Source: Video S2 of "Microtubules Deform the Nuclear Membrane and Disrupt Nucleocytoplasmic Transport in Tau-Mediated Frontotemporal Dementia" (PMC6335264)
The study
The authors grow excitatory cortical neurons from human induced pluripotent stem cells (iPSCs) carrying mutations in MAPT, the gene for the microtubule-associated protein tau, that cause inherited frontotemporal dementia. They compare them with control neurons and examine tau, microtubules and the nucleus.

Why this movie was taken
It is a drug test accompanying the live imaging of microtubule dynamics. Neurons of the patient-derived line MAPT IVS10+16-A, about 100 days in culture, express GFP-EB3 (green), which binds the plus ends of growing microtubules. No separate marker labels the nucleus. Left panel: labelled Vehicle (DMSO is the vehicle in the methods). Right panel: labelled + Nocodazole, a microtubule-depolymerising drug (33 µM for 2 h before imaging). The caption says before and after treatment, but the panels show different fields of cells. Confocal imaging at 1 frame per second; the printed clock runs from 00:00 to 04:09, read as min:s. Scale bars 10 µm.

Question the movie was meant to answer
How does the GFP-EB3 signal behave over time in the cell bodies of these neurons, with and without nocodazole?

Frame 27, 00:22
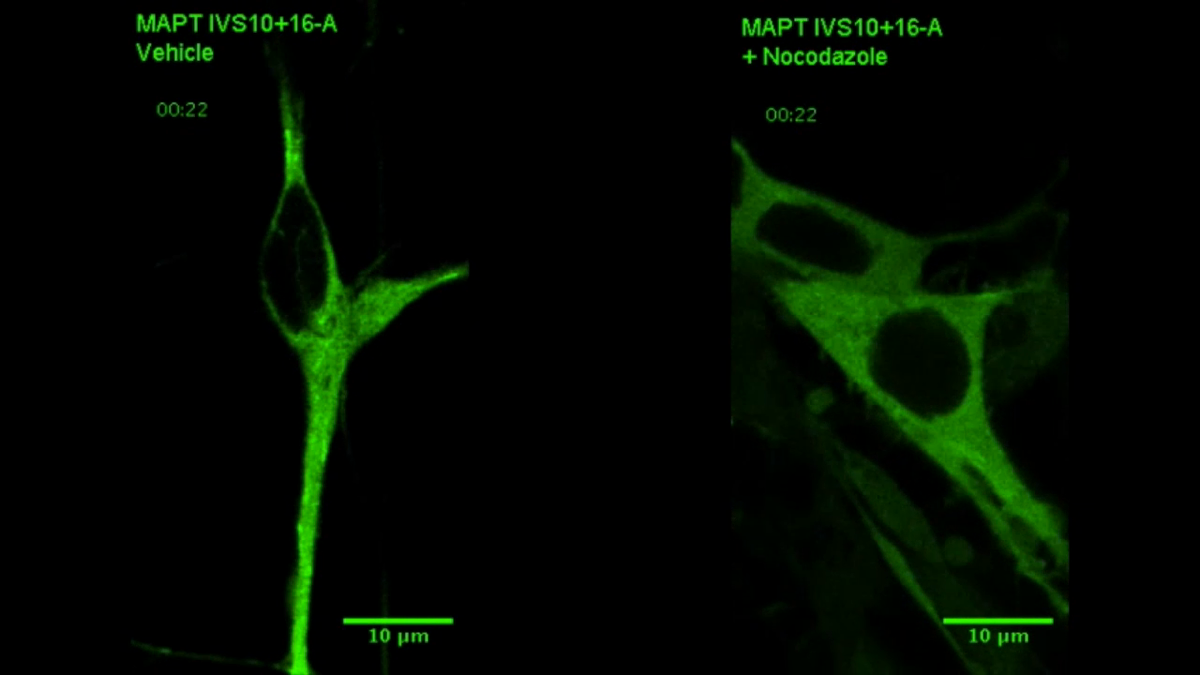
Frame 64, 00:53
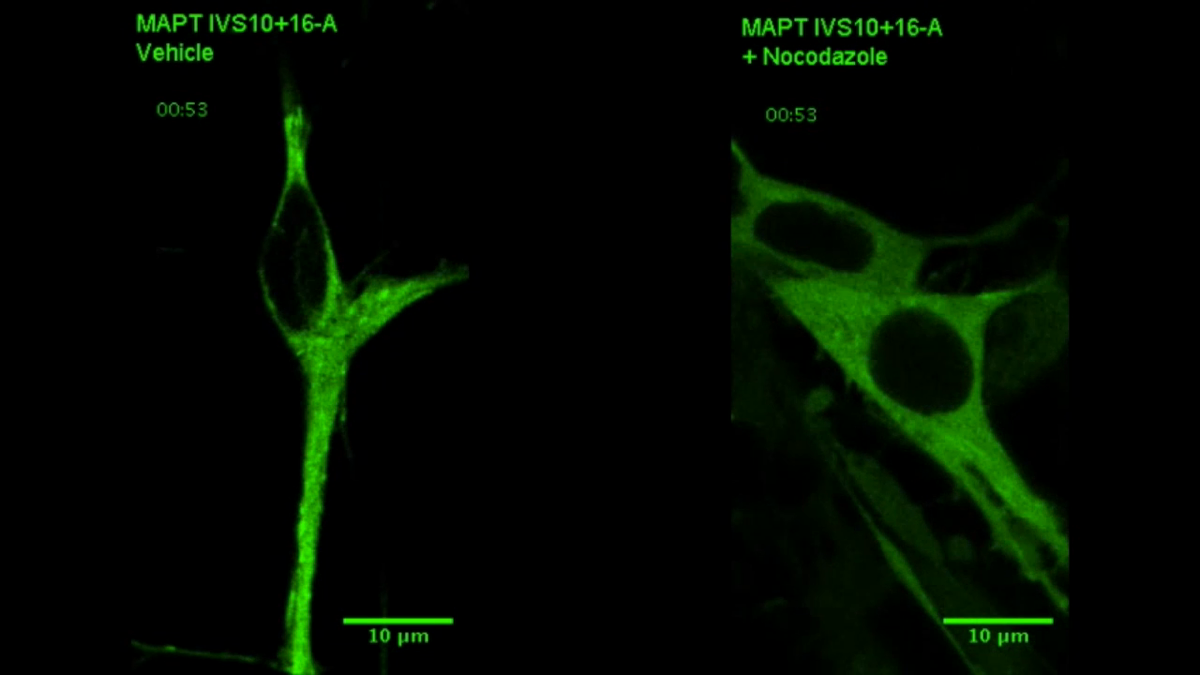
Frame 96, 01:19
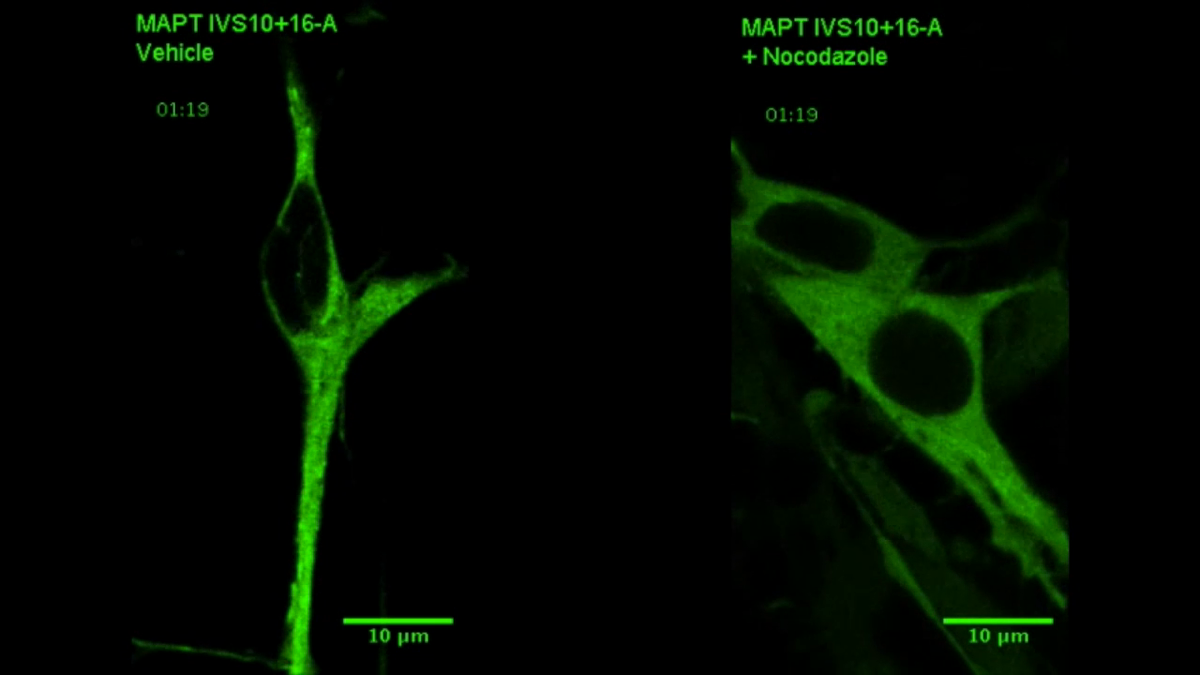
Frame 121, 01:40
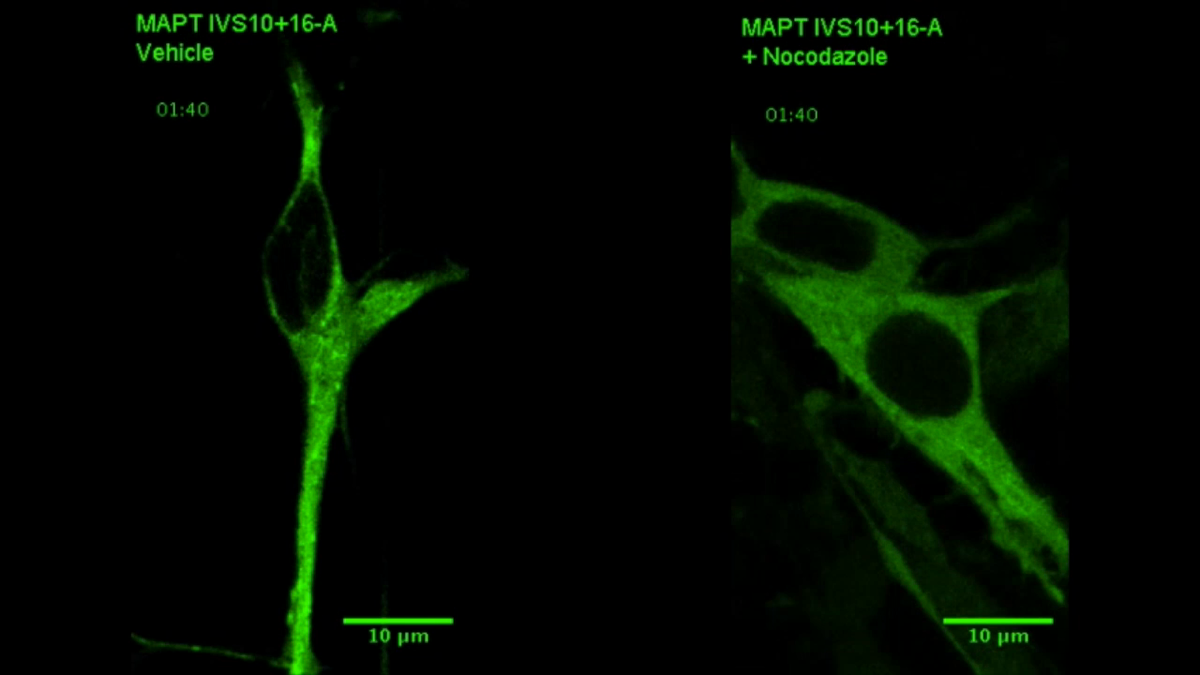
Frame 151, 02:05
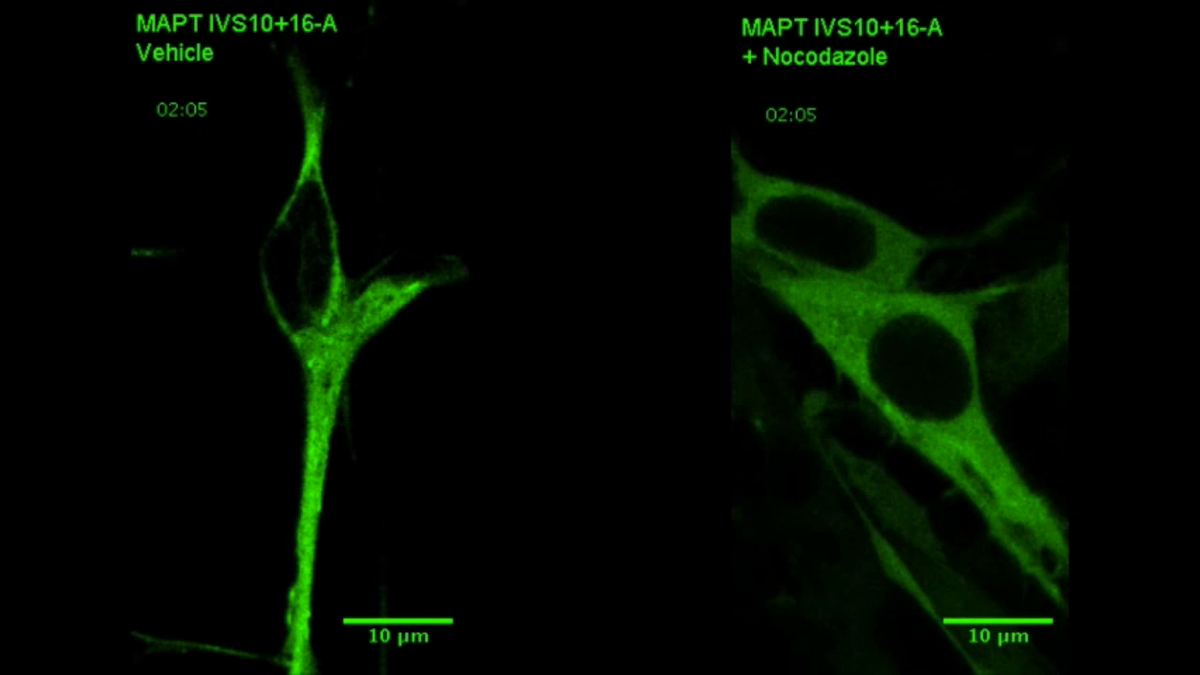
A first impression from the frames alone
A slow GFP-EB3 spot creeps along the intranuclear line, stalls and disappears. Seen: a single spot appears on the line around 01:14, is clear at 01:18–01:19, moves about 0.5 µm toward the neck and is gone by about 01:33. This is roughly a third of the usual comet speed in this neuron. Established: resistance to a growing plus end can slow it and promote catastrophe. Inference: a microtubule growing in a narrow nuclear fold may be loaded by the envelope, so the spot could report force at the fold. It is the only clear spot on this line in the movie. Growth partly along the optical axis is the main alternative.

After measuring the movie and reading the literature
Bright microtubule-tip spot lingers on a nuclear line
In one tau-mutant neuron, a single bright spot of a microtubule-tip marker appeared abruptly on a line crossing the presumed nucleus, crept about half a micrometre in 19 seconds, halted and vanished; one other mutant neuron shows two slow spots at the end of such a line, and what slows any of them is untested.

What is untested comes first. This movie has one colour and one plane, so it cannot show whether the spot is a microtubule end, whether the line is a nuclear fold, or whether any force acts. What follows is one event here and two in one other cell.

In this vehicle-treated MAPT IVS10+16-A neuron a faint GFP-EB3 line runs lengthwise through the dark nuclear area. One bright spot appears on it between unique seconds 73 and 74 (file frame 90), remains until second 92 (frame 111) and is gone one frame later. It moves 0.45 µm toward the upper neck, averaging 0.032 µm/s, and is motionless for its last 5 s. Drift along the line is negligible and the line and rim keep their brightness. It is the only persistent spot on the line in 250 s.

It is slow but not unique. Directed tracks in this neuron have median 0.066 µm/s and clean kymograph streaks about 0.1 µm/s, yet about one directed track in ten is as slow. More distinctive are its round shape and its abrupt edges, half of its peak gained and lost in single frames. It is brightest when stationary, whereas comet length follows growth speed; a stalled end should dim.

Video S1 was the only other movie. Of two mutant panels tested there, the IVS10+16-A neuron has two spots at the tip of an intranuclear line. One is slow, at 0.59 px/s, and builds up over about 4 s; the other is nearly stationary for 22 s, appears within 2 s and fades gradually. The P301L panel has none, nor do two control-type nuclei or two nocodazole nuclei. Where no line crosses the nucleus, absence is uninformative.

My best guess is EB3 on one or two microtubule ends in a cytoplasmic channel, growing mostly out of plane. A particle arriving and leaving is the main rival, favoured by the abrupt edges. Envelope load is possible, since ends stall at barriers in vitro and those stalled with EB3 undergo frequent catastrophe, but the Video S2 spot is not at a visible blind end and it brightens while still.

The source paper reports nuclear EB3 tracks, and Figure S2B appears to plot this very cell with two tiny fragments at the matching position. It does not describe slow or halted intranuclear spots in the passages I read. The sighting is confirmed; its mechanical meaning is open.

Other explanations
1. Non-comet particle (aggregate, vesicle or granule) arriving, dwelling, leaving: about 30%. For: one-frame edges, round, brightest when motionless, whereas comet length follows growth speed (PMC8606533). Against: it lies on the EB3 line; Video S1's second spot fades gradually. 
2. Plus end slowed by envelope load, then catastrophe (first reader): about 10%. For: slow, then halted, then lost; in vitro, ends stall at barriers and stalled ends with EB3 undergo frequent catastrophe (PMC6035287); Video S1's spots sit at the line's tip. Against: the Video S2 spot is part-way along the line with no visible blind end; it brightens while stationary; no deformation was measured; one directed track in ten elsewhere is as slow; only one of the two Video S1 spots is stationary. 
3. Microtubule above or below an unfolded nucleus: about 6%, not excluded by one plane. 
4. Drift, focus, compression or duplicate-frame artefact: under 2%.

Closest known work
Nearest: PMC6335264 (source; passages opened): nuclear EB3 tracks and microtubule-dependent lamina folds, same phenomenon. Left as new: only the slow, short-lived behaviour of individual intranuclear spots (3 events, 2 cells). PMC6035287 (opened): ends stalled at rigid barriers in vitro, catastrophe frequent with EB3; not cells or nuclei. PMC8606533 (opened): EB3 comet length follows growth speed, decoration about 2 s; argues against a bright stalled end. PMC13426208 (opened): EB3 imaging in MAPT neurons with NAT10 inhibition, whole-cell track durations; no single intranuclear event in the passages. PMC6351838 (opened): tau-induced nuclear invagination in flies; no plus-end imaging found. PMC12174318 (opened): microtubule-linked nuclear invaginations; no comet passages found. PMC8019731 (opened): no matching passages. PMC9901542, PMC13102949 (abstracts only): tau, nuclear tension, lamina invagination.

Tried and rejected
Tests the force claim needs and that could not be run: 3D speed, envelope marker, labelled tubulin, many folds. Not run: the IVS10+16-B panel. Drift, focus, compression and repeated frames do not explain the spot. The first control-nucleus test was unreliable for Video S1 (leaking mask, single-frame threshold) and was replaced by a persistence test. In a check the nocodazole polygon fell on cytoplasm, so its 24 tracks are discarded; the valid nocodazole check is a check. Many slow tracks from the automatic linker are probably noise in bright cytoplasm, so only directed tracks are compared; this filter itself removes halted ends and so biases the comparison toward faster tracks. Searches: checks.

